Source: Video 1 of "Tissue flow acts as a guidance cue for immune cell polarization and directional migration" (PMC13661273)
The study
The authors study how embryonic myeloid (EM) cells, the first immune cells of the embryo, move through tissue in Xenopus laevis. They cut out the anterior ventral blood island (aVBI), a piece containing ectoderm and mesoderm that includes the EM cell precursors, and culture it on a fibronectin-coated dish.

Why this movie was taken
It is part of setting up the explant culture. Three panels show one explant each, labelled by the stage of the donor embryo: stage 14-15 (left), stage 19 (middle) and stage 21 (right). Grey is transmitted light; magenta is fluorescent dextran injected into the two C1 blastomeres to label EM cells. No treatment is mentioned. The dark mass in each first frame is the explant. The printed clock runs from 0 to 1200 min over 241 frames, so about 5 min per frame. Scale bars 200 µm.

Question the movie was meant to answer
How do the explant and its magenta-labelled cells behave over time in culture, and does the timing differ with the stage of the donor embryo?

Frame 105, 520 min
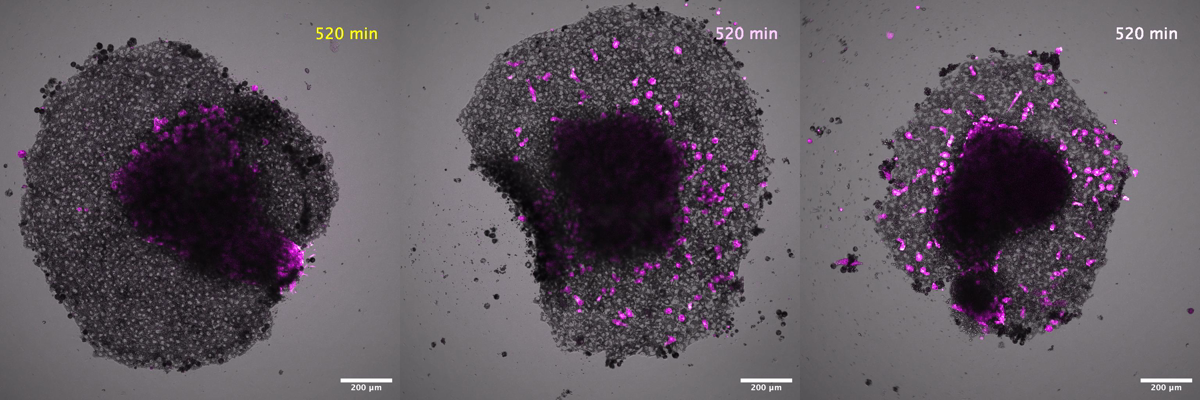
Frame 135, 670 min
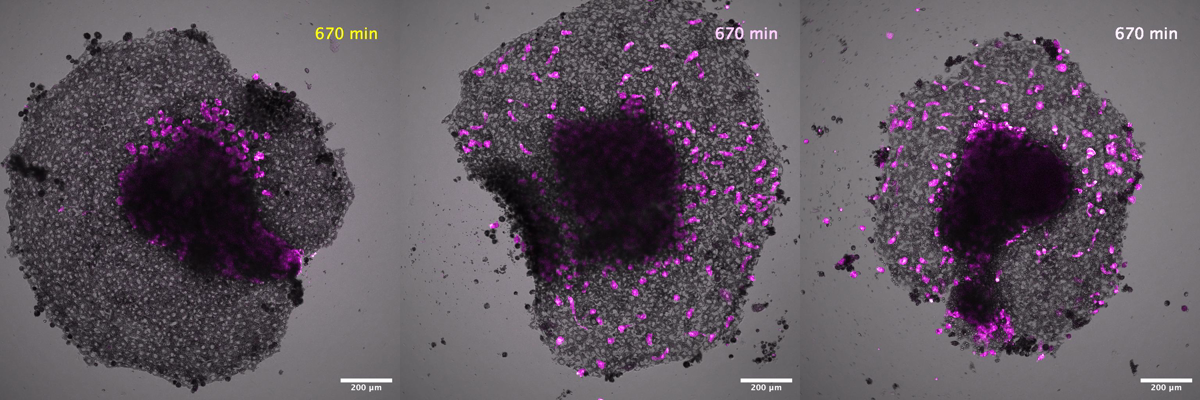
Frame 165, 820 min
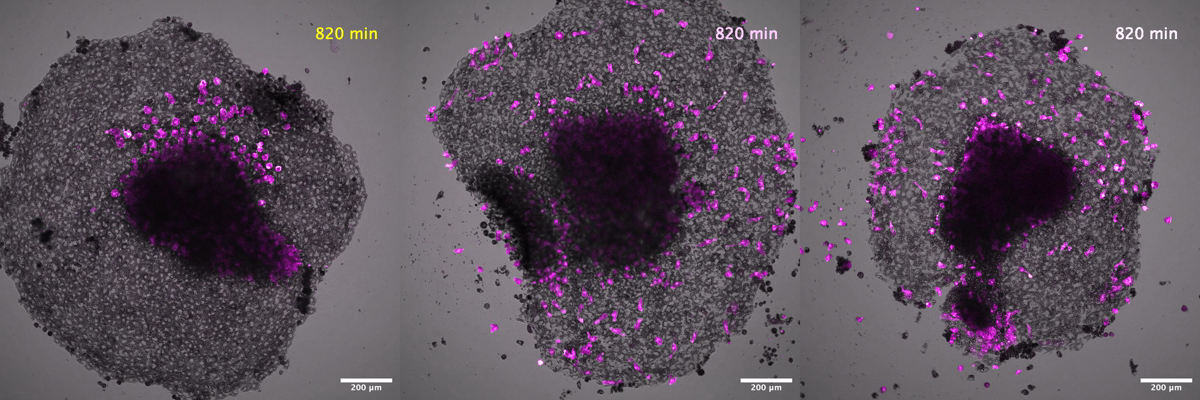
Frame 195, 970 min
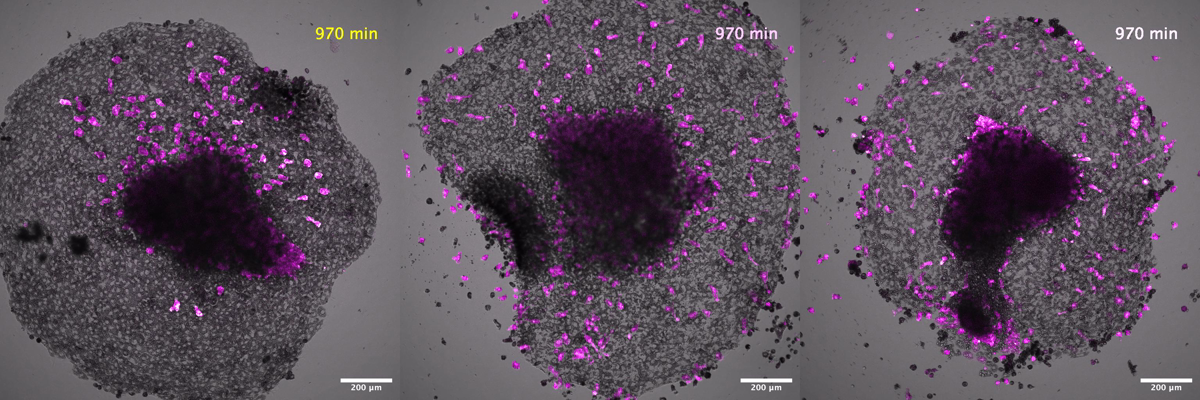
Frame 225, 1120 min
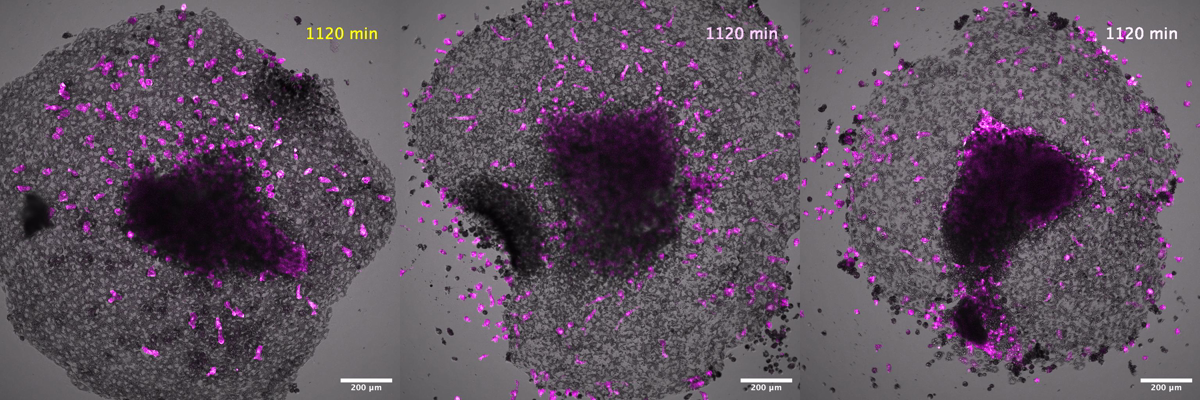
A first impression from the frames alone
Shed dark tissue seems to cross the youngest sheet, then compacts and changes orientation at one spot, as if carried by surface flow. Seen: a dark crescent of cells lies on the side lobe until about 615 min and is largely gone by 650 min, when dark clumps first appear on the far side of the sheet. A dark strip beside the corner cluster is still present near 785-820 min and gone by 855 min, when the far clump looks larger. The clump then goes from branched (855-925 min) to compact (990 min onward). It stays in nearly the same area while its outline keeps changing, and the explant margin becomes clean. Inference: debris from one side is delivered to, and held at, the other. Established: Xenopus embryonic epidermis develops multiciliated cells that drive directional surface flow at tailbud stages. Newly active cilia on the spread ectoderm could sweep and turn the debris, which would give a free readout of ectodermal maturation. Medium convection, stage tilt, loose floating tissue, or clumps arriving from elsewhere are the alternatives. The sheets contract print only sampled frames here, so the journey itself is not followed.

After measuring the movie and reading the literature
Shed cell clumps cross and hover above explant
In one young frog explant, two of two shed pieces of dark tissue vanished from one side just as similar pieces appeared about a millimetre away, where the clump then hovered for hours, probably held by water flow that beating skin cilia could drive, though cilia were not tested.

What drives this movement is untested: the material has no beads, no cilia staining and no fast imaging. What is seen comes from one explant and two events.

In the stage 14-15 explant, dark shed tissue leaves one side and similar tissue appears on the other in 2 of 2 large losses. The crescent on the side lobe bends inward over about 40 min, blurs at 645 min and is gone at 650 min. In that same frame a clump stands about 0.8 mm away, where there was none. Between 835 and 840 min the strip beside the labelled corner vanishes and the central far clump doubles. The image does not shift. No frame catches a clump on the way, and the far side was already darkening before the second loss, partly because a rim clump came into view. I think transport by fluid is likely, but it is inferred.

The first clump drifted to the left rim and came back about three hours later to join the second. From then on the clumps stay over one area, blurred, with changing outlines. Two exchange pieces and merge near 985-995 min. The merged clump keeps its place to within about 10 by 24 µm (SD) for over 3 h, above tissue that hardly moves. Spinning is not shown: orientation turns by only 19° per frame, without a consistent angle.

Tissue and migrating cells are too slow to do this. Tilt fits poorly, since matter reaches the site from opposite sides. A flow that converges or recirculates fits better. The ectoderm faces up with the coverslip removed, and Xenopus skin develops flow-making multiciliated cells whose polarity settles around stage 26; beads over embryos are moved by them. Cilia are therefore my leading motor, at 0.55.

Against this, none of four other movies and neither older panel of this one repeats it, though older donors should be ciliated sooner. How many had loose tissue on the sheet was not counted. In Video 3 floating clumps and droplets move even over bare dish, and in Video 11 rim cells scatter in one interval in a drainage experiment. Medium flow not made by the sheet stays open.

The text and peer review passages found do not report it; the relevant Extended Data figure was not available. I score it as a real observation, seen once, most likely known ciliary transport in a new setting.

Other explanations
1. Medium flow not made by the sheet: convection, evaporation, lens or handling (0.28). For: in Video 3 clumps and droplets shift between frames over bare dish; in Video 11, an imposed-drainage experiment, dark round cells leave the rim between frames 33 and 34, with a change in illumination. Against: in Video 1 the clump stays within tens of µm for over 3 h and matter reaches the site from the right and from the left rim. No off-sheet tracer in this panel separates the two.
2. Clumps from outside the field, unrelated to the losses (0.10). For: transit unseen, far area exceeds the matched gains. Against: 2 of 2 coincidences, similar areas.
3. Tilt or gravity (0.05). For: a fixed collecting place. Against: entry from opposite sides and continued change of outline out of focus.
4. EM cells or sheet movement carrying it (0.02). Against: near 1 mm in 5 min; sheet patches move about 0.5 px (2 µm) per frame or less.
5. Stage jump, splice or display artefact (<0.01): registration steady.

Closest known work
Nearest: PMC9018822 (opened, passages): Xenopus epidermal multiciliated cells drive coordinated flow along the embryo; rootlets unpolarised at stage 21-22, polarity determined around stage 26; flow measured with beads at stage 30-32. Same: the proposed motor. Differs: intact embryos, beads, no debris trap.
PMC12110593 (opened, passages): bead transport over embryo skin falls when cilia are shed; a causal test that is missing here.
PMC6994656 (opened, passages): Xenopus ectoderm aggregates regenerate a mucociliary surface with multiciliated cells by 24 h; no debris transport in the passages read.
PMC10442439, PMC7731788: listing only, not opened.
What is left as new: debris apparently collecting and held above one place on a spreading aVBI explant, seen once. Five searches, titles and openings only.

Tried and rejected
Stage jump or splice (rejected). Steady rotation of the held clump: rotated matching gives scattered angles and axial turn is 19° per frame, so no spin is claimed. Automatic detection elsewhere: the strict version finds no blob over 60 px in the stage 19 panel and a few, off-sheet or at margins, in the stage 21 panel; the looser version gives events in every panel tested, many of them cells and margins, and cannot serve as a negative. Full margin cleaning (top rim only). Timing as a readout of ectodermal maturation: not supported, since departure depends on when tissue breaks off.

